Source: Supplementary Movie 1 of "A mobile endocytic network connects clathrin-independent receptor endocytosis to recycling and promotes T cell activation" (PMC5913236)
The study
The authors follow the T cell receptor (TCR) in human Jurkat T cells, asking how it leaves the plasma membrane, where it goes inside the cell and how it returns, using photoactivation, live confocal microscopy, inhibitors and knock-outs.

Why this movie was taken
It is the resting-cell condition, to be compared with cells on activating antibodies. A Jurkat cell expressing TCRζ (a TCR complex subunit) fused to photoactivatable mCherry sits on poly-L-lysine, a non-activating surface, at 37 °C. A restricted area of the plasma membrane was briefly lit with 405 nm light. Only molecules switched on by that light fluoresce, so the white signal reports where the photoactivated TCRζ is. Single channel, one panel, confocal; imaged for 250 s, a frame roughly every 8 to 10 s (exact interval not stated for this file). No clock, scale bar or labels in the frames; movie identified from file order.

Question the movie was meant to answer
In a T cell that has not been activated, what happens over time to TCRζ that was at one area of the plasma membrane?

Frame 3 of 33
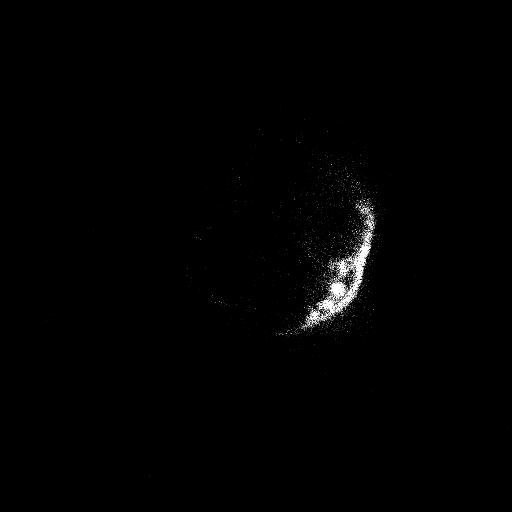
The resting Jurkat T cell carries its antigen receptor, a TCRαβ heterodimer assembled with CD3 chains and a ζ dimer, across its plasma membrane. ζ carries most of the ITAMs that signal when the receptor is engaged. From other work, this surface pool is not static even without antigen: receptors diffuse laterally, are slowly endocytosed (about 1% of the surface pool per minute in Jurkat cells, PMC1920549), and mostly return from endosomes to the membrane. Photoactivation marks one cohort of ζ, so its later positions can separate spread within the membrane from uptake into the cell; fading alone could also be bleaching or movement out of the confocal plane.

This is the first image after the pulse, since the two frames before it are dark, so the marked ζ still lies close to where it was switched on, in a crescent along one flank of the round cell. Its tapering ends probably show the limits of the lit area, with perhaps a little early diffusion, while the opposite membrane shows only faint traces. Several bright bodies, one large and round, lie just beneath the crescent. They are probably endosomes that already held ζ and were lit by the same pulse, because only one frame interval at most was available for uptake; membrane folds are also possible. The deeper cytoplasm is nearly empty of marked ζ.

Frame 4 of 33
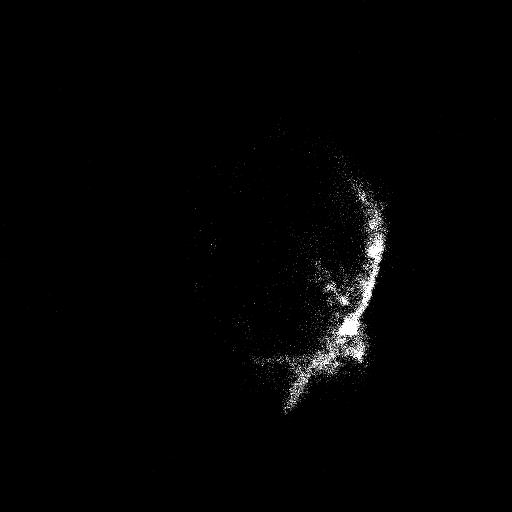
The resting cell is remodelling the same stretch of surface that carries the marked receptors. At the lower end of the crescent, the membrane now reaches beyond the rounded cell outline as a long arm and a shorter one, both containing photoactivated ζ. This is probably an actin-driven ruffle or protrusion carrying receptors along. Because it appeared within one frame interval, it may instead be an existing fold that swung into the confocal plane, especially as the whole cell edge has also shifted.

Marked ζ also lies farther along the membrane on both sides of the original patch, which fits lateral diffusion. Diffusion within this section cannot be the whole cause, however: the section holds over half as much marked ζ again as one frame earlier, so labelled membrane has probably moved into the plane, or the pulse was still adding label. The large round body is no longer where it was. A very bright mass now sits at the base of the protrusions, another on the upper flank, and weaker puncta lie further inside. They cannot be matched one to one, so inward transport is not established, and membrane folds now seem a stronger alternative to endosomes for some of them.

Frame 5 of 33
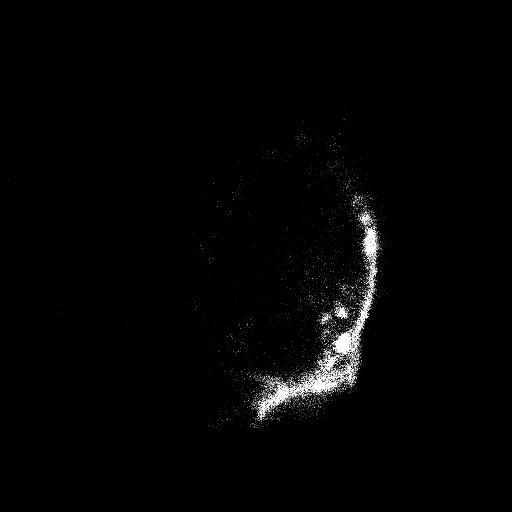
The resting cell keeps reshaping its lower surface, and marked ζ moves with it. The two arms have given way to one broad, angular shelf that lies farther out from the cell body, is forked at its far end and is brighter than before. Its persistence favours a real protrusion, probably an actin-driven ruffle, over a fold briefly crossing the confocal plane. The marked ζ in the section has now about doubled since the first image after the pulse, so the added signal cannot come only from receptors diffusing in from the patch. More labelled membrane entering the plane is the likeliest source, with further activation as an alternative.

The bright mass at its base now looks like a compact body just inside the cell, with the membrane running past it on the outer side. This shifts the balance back toward an endosome for that one, though when it acquired ζ remains unknown. Two small puncta deeper in have become distinct, probably vesicles. The mass on the upper flank instead lies flattened along the membrane. Beyond it, marked ζ has not advanced, so the upward spread suggested earlier is unsupported, and the far membrane stays nearly unmarked.

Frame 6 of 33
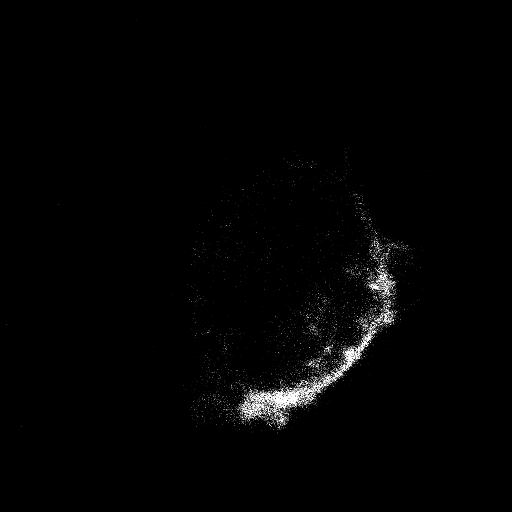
The resting cell has smoothed its lower surface while ruffling its flank, and most marked ζ has stayed with the membrane. The angular shelf is now a rounded edge continuous with the flank, with a thick, bright lower end and a small spur. The ruffle probably folded back or the cell body spread into it, though a shift in focal plane could contribute. Higher up, the formerly thin, smooth flank bulges outward, carries a faint thin process and has dimmed, and the flattened bright mass there is gone.

The compact body at the shelf's base is no longer distinct. A smaller bright spot lies on the membrane close by, but the frames cannot show whether the body moved against the membrane, fused with it or left the plane. The deeper puncta have become diffuse haze, so they give no evidence of inward transport yet. Marked ζ reaches little farther around the cell, and the opposite membrane remains almost unmarked: reshaping, perhaps with some cell rolling, explains more of this redistribution than diffusion does.

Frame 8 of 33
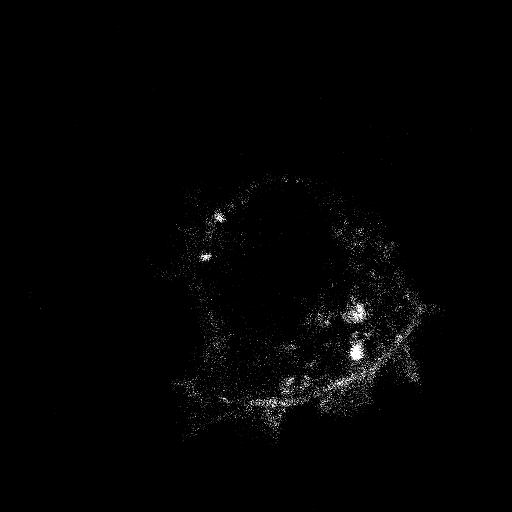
The resting cell is spreading its marked ζ rather than losing it, and now holds it in three places: thinned along the original flank, faintly around most of the cell edge, and in distinct internal bodies. Over two frame intervals the crescent dims three- to fourfold as the opposite membrane becomes traceable, yet the ζ signal in the whole section falls only modestly, by roughly a tenth. Bleaching and loss from the plane therefore explain little of the dimming, and lateral spread deserves more weight than my last note gave it. The speed suggests that cell rolling, or a new section through partly labelled membrane, contributes too.

One compact body appears clear of the flank membrane, then two, in the cytoplasm beside a large dark area that is probably the nucleus. Their separation from the membrane makes endosomes the best reading, consistent with constitutive uptake, though their path from the surface was not seen. Two small spots also appear near the opposite membrane. They could be vesicles carried there by motors, possibly for recycling, or structures entering the plane; no fusion is visible. Meanwhile, the lower surface extends several webbed protrusions containing ζ, probably actin-driven.

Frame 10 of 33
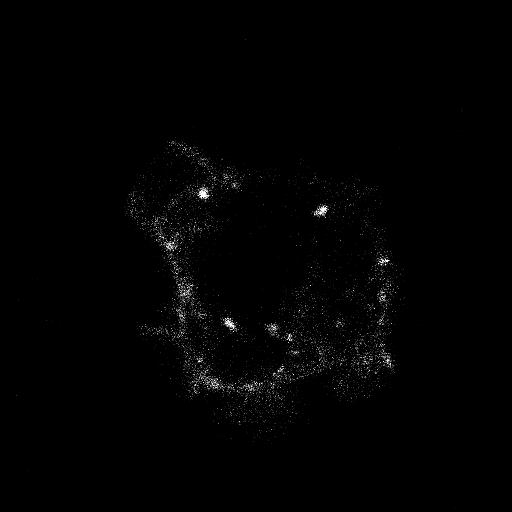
The resting cell now carries marked ζ around most of its perimeter, with only the upper stretch still faint. The flank opposite the original patch has become as well labelled as the patch itself, which keeps fading into a broken line. Lateral diffusion probably accounts for part of this, but in about 16 s, cell rolling or a focal shift may well contribute. Recycled vesicles can add little this soon, since in Jurkat cells only about 1% of surface TCR is taken up per minute at rest (PMC1920549).

Inside, the two large bodies near the patch give way to smaller compact ones scattered around the nucleus. Endosomes may be dividing and moving along microtubules, though most cannot be matched between frames, so neither division nor transport is shown. One spot near the opposite membrane can be followed. It brightens, then lies clear of the cell edge as a broad lobe extends beyond it, which strengthens the endosome reading. Its neighbour comes to lie on the membrane and dims, as delivery of ζ to the surface would look, but leaving the plane would look the same. The new lobe carries ζ along its outline, so marked receptors are present in membrane far from the patch.

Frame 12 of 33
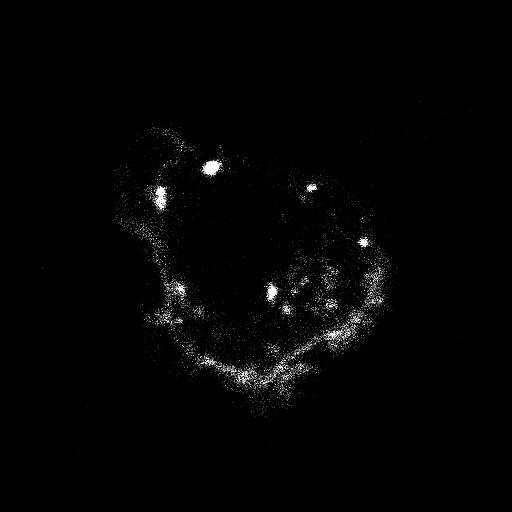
The resting cell now holds marked ζ in a group of probable endosomes beside its nucleus while keeping much of it on the surface. The brightest body sits at the nuclear edge with a weaker neighbour. They hold their spacing over the last frame interval as the cell shifts, and more faint puncta resolve between them and the original flank. This may be the recycling compartment that T cells keep near the centrosome, but neither is marked here and no body was followed in from the membrane.

At the base of the lobe, the tracked endosome grows larger and brighter, and an elongated body appears nearby within one interval. Endosome fusion could do this, as could movement into the plane; other spots near the cell edge vanish and reappear.

The lower part of the original flank and the lower surface now form a brighter, continuous band. My earlier fading of the patch was therefore partly reshaping or focus, since bleaching and uptake would not readily reverse.

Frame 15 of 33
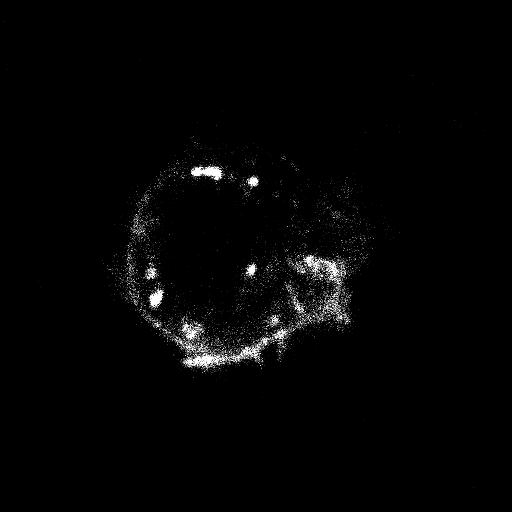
The resting cell pulls in its lobe and rounds up on that side, while marked ζ persists in both membrane and internal bodies. The nucleus-edge body stays through every frame of the interval, though smaller, as the surface around it changes shape. That supports an endosome held near the nucleus over a membrane fold.

Between the nucleus and the opposite membrane, one body brightens, then a second appears and the pair remains. These are probably endosomes in the thin cytoplasm there, but splitting, transport and entry into the plane look alike. The tracked endosome beneath the lobe dims within one interval, so its earlier growth was more likely focus than fusion. The bright bar now near that site may be the elongated body, displaced and lengthened, or several endosomes side by side.

Meanwhile, the lower surface draws into a tighter, brighter band, and the original flank buckles into an angular, ζ-rich fold, probably by actin remodelling. A large body seen just inside that flank is no longer distinct, so return to the membrane cannot be inferred.

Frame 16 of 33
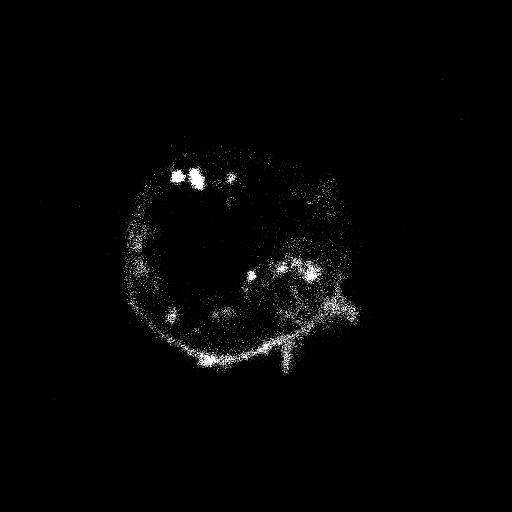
The resting cell moves its probable endosomes around the nucleus while the labelled lower membrane stays almost in place. Beneath the retracted lobe, the bright bar resolves into two compact bodies. Its earlier waist favours neighbouring endosomes over one long one, though fission remains possible. They and a dimmer spot beside them shift together, keeping their spacing, while the nucleus-edge body barely moves. This is therefore not whole-cell drift. Flow or turning of the thin cytoplasm there fits better than independent motor runs.

Near the opposite membrane, the pair is lost. One weaker body lies lower and farther inward, perhaps one of them displaced in the same sense, but without a certain match.

The ζ-rich fold at the original flank loses its angular outline, leaving puncta strung toward the nucleus. Folding inward or uptake could leave these, as could endosomes the fold had obscured; internalisation was not seen. Below, the membrane band thins and smooths while a ζ-bearing spike lengthens, so cortical remodelling continues without antigen.

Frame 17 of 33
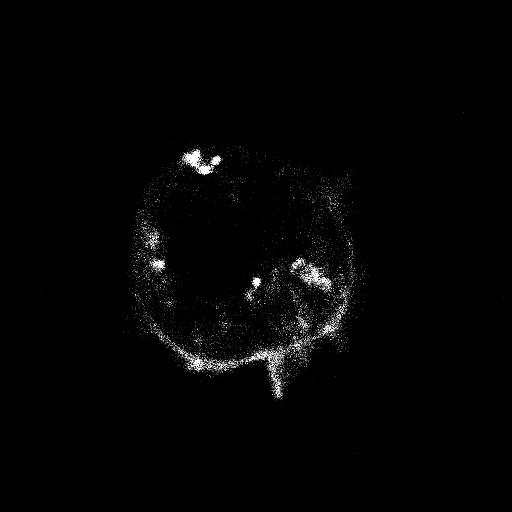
The resting cell draws its brightest probable endosomes together against the membrane left by the retracted lobe. The two compact bodies and a third, probably the dimmer spot beside them, now touch in a V-shaped cluster. They close on one another while the nucleus-edge body shifts only slightly, so my earlier reading of shared cytoplasmic flow is weakened; motor-driven gathering or tethering fits at least as well. They remain separate lobes, so neither fusion with each other nor delivery to the surface is shown.

At the original flank, the puncta become a continuous strip with a small ring at its inner end, lying clear of a now rounded, traceable membrane. This favours an internal, possibly tubular endosome, although a deep fold cut by the plane remains possible.

Near the opposite membrane, one body sharpens as the lower one disappears, without a certain match. Below, the ζ-bearing spike lengthens again with fainter webbing beside it, making sustained actin-driven protrusion likely.

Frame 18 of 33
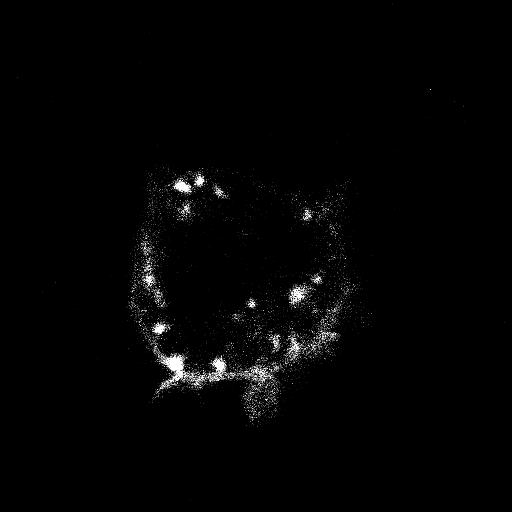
The resting cell scatters the endosome cluster it had just gathered, so my earlier idea of stable tethering or fusion loses support. The V-shaped group separates into distinct bodies beneath a flattened upper membrane, with a dimmer one deeper. The nucleus-edge body and its weak neighbour move toward the lower membrane in the same direction as the cluster, so whole-cell displacement or shape change probably accounts for much of this.

At the original flank, the ζ-rich strip gives way to a compact body and a smaller spot. A tubular endosome could have rounded up or divided, but a tilted structure leaving the plane would look similar.

Two bright bodies now abut the inner face of the lower membrane. They may be endosomes arriving to recycle ζ, or fresh uptake; because several other bodies appear in the same interval, a focal shift is a strong alternative. Below, the spike becomes a broad, faint lobe, probably a ruffle sheet previously seen edge-on, while a new ζ-bearing spike extends nearby.

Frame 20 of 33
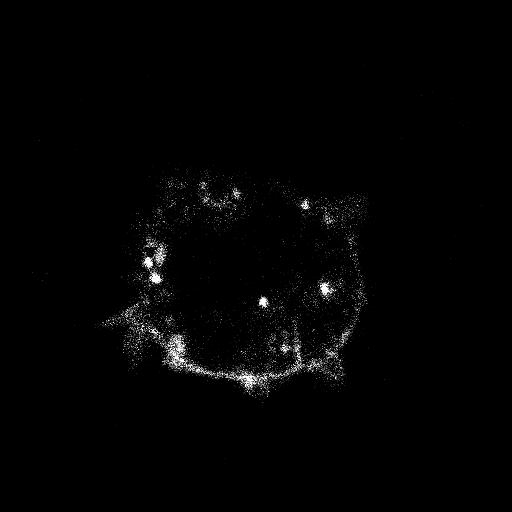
The resting cell loses the two bodies from the inner face of its lower membrane within one frame interval, leaving a thin, continuous ζ-bearing line. Recycling by fusion could do this, but the cohort beneath the upper membrane dims too and gives way to a faint curved outline, so a change in the optical section is at least as likely. A diffuse, thick patch then forms near one former site, perhaps a fold, without showing delivery.

The nucleus-edge body brightens yet stays nearly in place, strengthening its reading as a retained endosome. The body near the original flank shifts outward as that membrane moves outward, so it may be carried by the shape change. Near the opposite membrane, two compact bodies sharpen beside a ring-like structure, probably endosomes.

Below, the broad lobe narrows to a spike and then a stub while a pointed, webbed protrusion extends from the opposite lower flank. A thin ζ-bearing line now runs inward from the lower membrane; a deep fold seems likelier than an endocytic tubule.

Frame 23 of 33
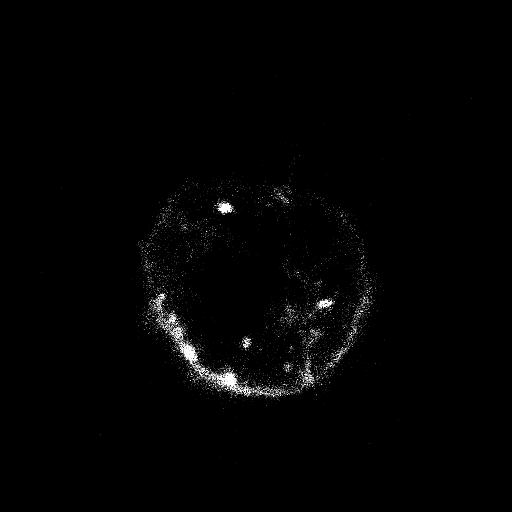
The resting cell rounds up and lines probable endosomes along its surface, on the side away from the original patch. The pair near the opposite membrane gives way to a chain of compact bodies just inside the cell edge, while another bright body abuts the lower membrane. Within about two frames the chain lies flush with the membrane, its bodies blending into a thicker, brighter ζ band. Two bright swellings remain on it, one left from the chain and one probably the body already at the lower membrane. Docking followed by fusion would look like this, making it the best candidate so far for recycling to the surface. No burst of ζ spreading from a single body is seen, though, and the membrane closing over the bodies as the cell rounds, or a focal shift, could also explain it.

The nucleus-edge body gives way at once to faint puncta, and the later body lies well below its site, so my reading of it as a stably retained endosome is weakened. The lower protrusions withdraw, probably as cortical actin contracts. The inward ζ-bearing line remains or re-forms, favouring a fold or tubule over a momentary artefact.

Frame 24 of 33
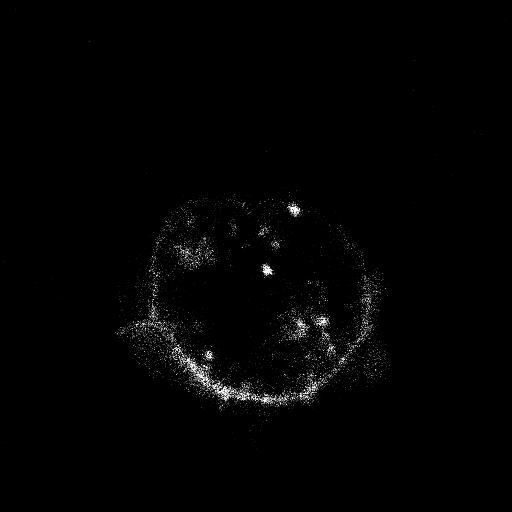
The resting cell loses the two bright swellings from the membrane opposite the original patch and below it, leaving a more even, grainy ζ band. Endosomes that had fused and let ζ diffuse into the membrane would leave this, so recycling remains possible. Yet the band between the swellings gains only slightly, and this stretch as a whole loses about a quarter of its marked ζ in one interval while the section as a whole loses about 4%. Most of the swellings' ζ therefore left this stretch, by moving out of the plane or elsewhere in the cell, rather than joining the visible membrane. One compact body now sits just inside the band, which could be a swelling that never fused, or a different endosome.

A shift in the optical section is the stronger reading, because the bright body near the upper membrane is gone while others appear: one at that membrane, one within the formerly dark nuclear area, and diffuse haze nearby. The former nuclear-area body probably lies in a nuclear indentation or in cytoplasm above or below the nucleus.

Toward the original flank, a beaded string ending in a compact body replaces the inward line. This favours a tubule or a row of endosomes over the deep fold I preferred; in other resting Jurkat cells, TCRζ is found in GRAF1-coated tubules (PMC6912536). Meanwhile, the cell extends a faint, pointed ζ-bearing sheet beside the evened band, so ruffling resumes after rounding.

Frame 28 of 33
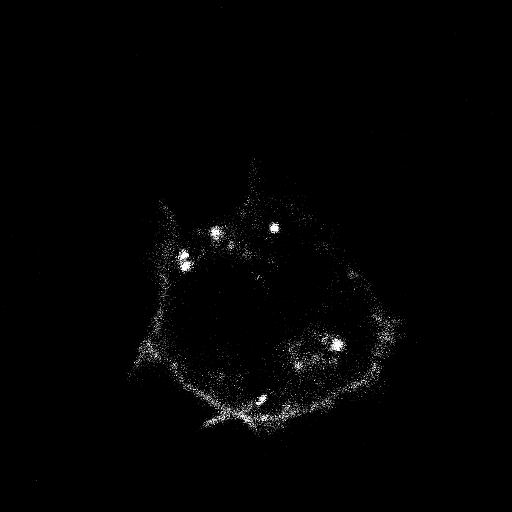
The resting cell keeps a hazy, ζ-rich zone between its nucleus and the original flank in every frame of this interval, though the bright body within it shifts or is exchanged. A persistent zone with mobile contents fits a perinuclear recycling compartment better than one retained endosome does, but no marker confirms it.

Elsewhere, turnover is fast. The body over the nuclear area becomes a pair within one interval, and the dark area then clears as compact bodies appear toward the upper edge. Movement around the nucleus or a focal shift could explain this. A body brightens at the lower membrane beside a thin inward tubule or fold. It gives way to a diffuse, thickened patch, as fusion might leave, yet two bodies return nearby and an elongated one remains. Transient docking or focal change is therefore as likely as ζ delivery.

Meanwhile, probable actin remodelling turns the rounded cell angular, with ζ-bearing spikes at several corners, including far from the original patch.

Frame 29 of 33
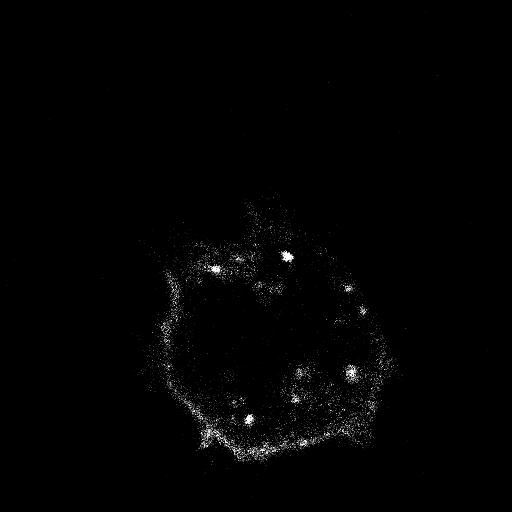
The resting cell shifts almost as a unit toward its lower side, carrying its probable endosomes along. The nucleus-edge body, its weaker neighbour and the two upper bodies move a similar distance in roughly the same direction, as does the lower membrane, so most of this is whole-cell movement on a non-activating surface, perhaps with stage drift, rather than motor transport.

The elongated body at the lower membrane is the exception. If the compact body there is the same one, it lags behind the membrane and now lies clear of it, without the inward line beside it. That weakens fusion for this body and favours transient contact, or a fold that has relaxed.

The ζ-rich perinuclear zone persists but spreads more diffusely, with its brightest body now separate. The pair near the opposite membrane is lost, without visible delivery, while two small bodies sharpen at the upper part of the original flank. Spikes at several corners shorten or become broad, faint sheets, so ruffling continues.

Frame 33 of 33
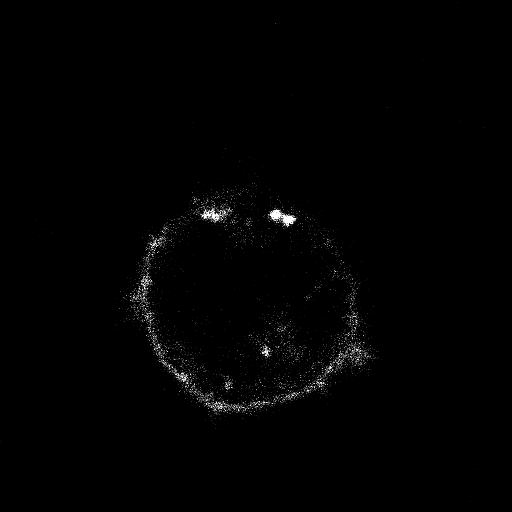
The resting cell ends the movie with marked ζ spread around most of its surface and held in a few probable endosomes, no longer concentrated in the original patch. As the angular outline rounds up, a thin ζ line becomes traceable around most of the edge, with the original flank no brighter overall than the opposite one. The spread is not even, however: the lower membrane and the opposite flank stay brightest, while the upper membrane and the upper part of the original flank carry only about a fifth to a half as much signal. Lateral diffusion probably contributes, but it would keep evening the label out, so unequal membrane slope through the section, folding or slow exchange must also shape the pattern. Recycling should add little in this time.

Near the upper membrane, one bright endosome elongates, then becomes two bodies that stay paired and change orientation over the last three frames. Fission, or a second endosome turning into view, would fit; neither body enters the membrane. Beside them, a diffuse ζ-rich patch gives way in the last frame to a bright elongated body, which could be endosomes gathering or a focal change.

The body above the lower membrane remains clear of it throughout, dimming by the end, which further weakens fusion there. The perinuclear zone persists, smaller, around one compact body, while the large separate body near the original flank is lost at once, without visible delivery. Late on, surface and endosomes shift back upward together, so this is whole-cell movement or drift. Uptake and return are thus consistent with the movie but never directly seen.

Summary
The resting Jurkat cell keeps its antigen receptors mobile without antigen. From other work, surface TCR diffuses, is slowly endocytosed and mostly recycles. Times count from the first image after the pulse (frame 3; frames 1 and 2 are dark), at about 8 s per frame. At that point marked ζ forms a crescent on one flank, with bright bodies already beneath it. Over the next 25 s, ruffles, probably actin-driven, carry ζ outward from the lower surface. By about 40 s (frame 8) the crescent has thinned three- to fourfold, the opposite membrane is faintly labelled and compact bodies, probably endosomes, lie clear of the surface. By about 55 s (frame 10) ζ outlines most of the perimeter except a faint upper stretch. From about 70 to 145 s, these bodies gather and scatter around the nucleus and beneath distant membrane, while folds and spikes come and go. Near 160 s (frame 23), a chain of bodies lies flush with the membrane away from the patch; by the next frame its swellings are gone. At the end, ζ remains around most of the edge and in a few internal bodies. The original patch no longer stands out, but the label is uneven: the lower membrane and opposite flank stay several times brighter than the faintest upper stretch.

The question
The movie answers this partly. It clearly shows that ζ from one area does not stay there: the crescent in frame 3 becomes a perimeter-wide but uneven distribution by frame 10 and in frame 33, with internal ζ-bearing bodies far from the patch from frame 8 onward. As the crescent thins (frames 6 to 8), the section loses only about a tenth of its signal, so ζ spreads rather than vanishes. This fits lateral spread, with some constitutive uptake. The routes are not resolved. No body is followed in from the membrane, and the bodies seen at once after the pulse were probably lit by it. In the best recycling candidate (frames 23–24), the membrane gains only a small part of what the bodies lose. ζ signal in the section doubles, falls and doubles again (frames 3, 5, 10, 15), so labelled membrane and bodies probably move in and out of one plane and brightness cannot measure uptake or return. In the companion movie of a cell on activating antibodies, marked ζ instead leaves the edge for one central cluster, whose share of the signal rises from about 9% to 49%; nothing so concentrated forms here, though that spread cell is cut differently.

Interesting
First, ζ reaches the opposite membrane surprisingly fast. Reported TCR diffusion is 0.12 µm²/s in Jurkat cells (PMC1920549) and 0.40 µm²/s in a mouse T-cell hybridoma (PMC5862878). On a sphere 12–15 µm wide, these would even out a patch in roughly 150–230 s or 45–70 s, so diffusion alone could match the 55 s seen here only at the faster value. Recycling is unlikely to help: Jurkat cells at rest take up about 1% of surface TCR per minute and return about 5% of the internal pool per minute (PMC1920549). Cell rolling, a changing section, or activation above and below the plane, which 405 nm light does cause (PMC6763463), are better candidates. Confidence is moderate, since this movie has no scale; volumetric imaging with an inert membrane marker, with and without dynamin inhibition, would test it.

Second, ζ-bearing spikes and webbed sheets form without antigen (frames 8 and 16). They could scan for antigen, or reflect poly-L-lysine adhesion or light stress. Protrusion is likely, its function a guess; compare non-adhesive supports, omit 405 nm light and inhibit Arp2/3.

Third, a hazy ζ-rich zone persists beside the nucleus late on, while its bright bodies move or change (frames 24–33). It may be a pericentrosomal recycling compartment, but a second hazy patch beneath the upper membrane in many of these frames weakens the case for a single one. Confidence is low; co-image Rab11 and centrosomes, and depolymerise microtubules.

Fourth, thin ζ-bearing lines run inward from the lower membrane (frames 19–25). They may be endocytic tubules, since TCRζ occurs in GRAF1-coated tubules in resting Jurkat cells too (PMC6912536), or deep folds. Confidence is low; co-image GRAF1.

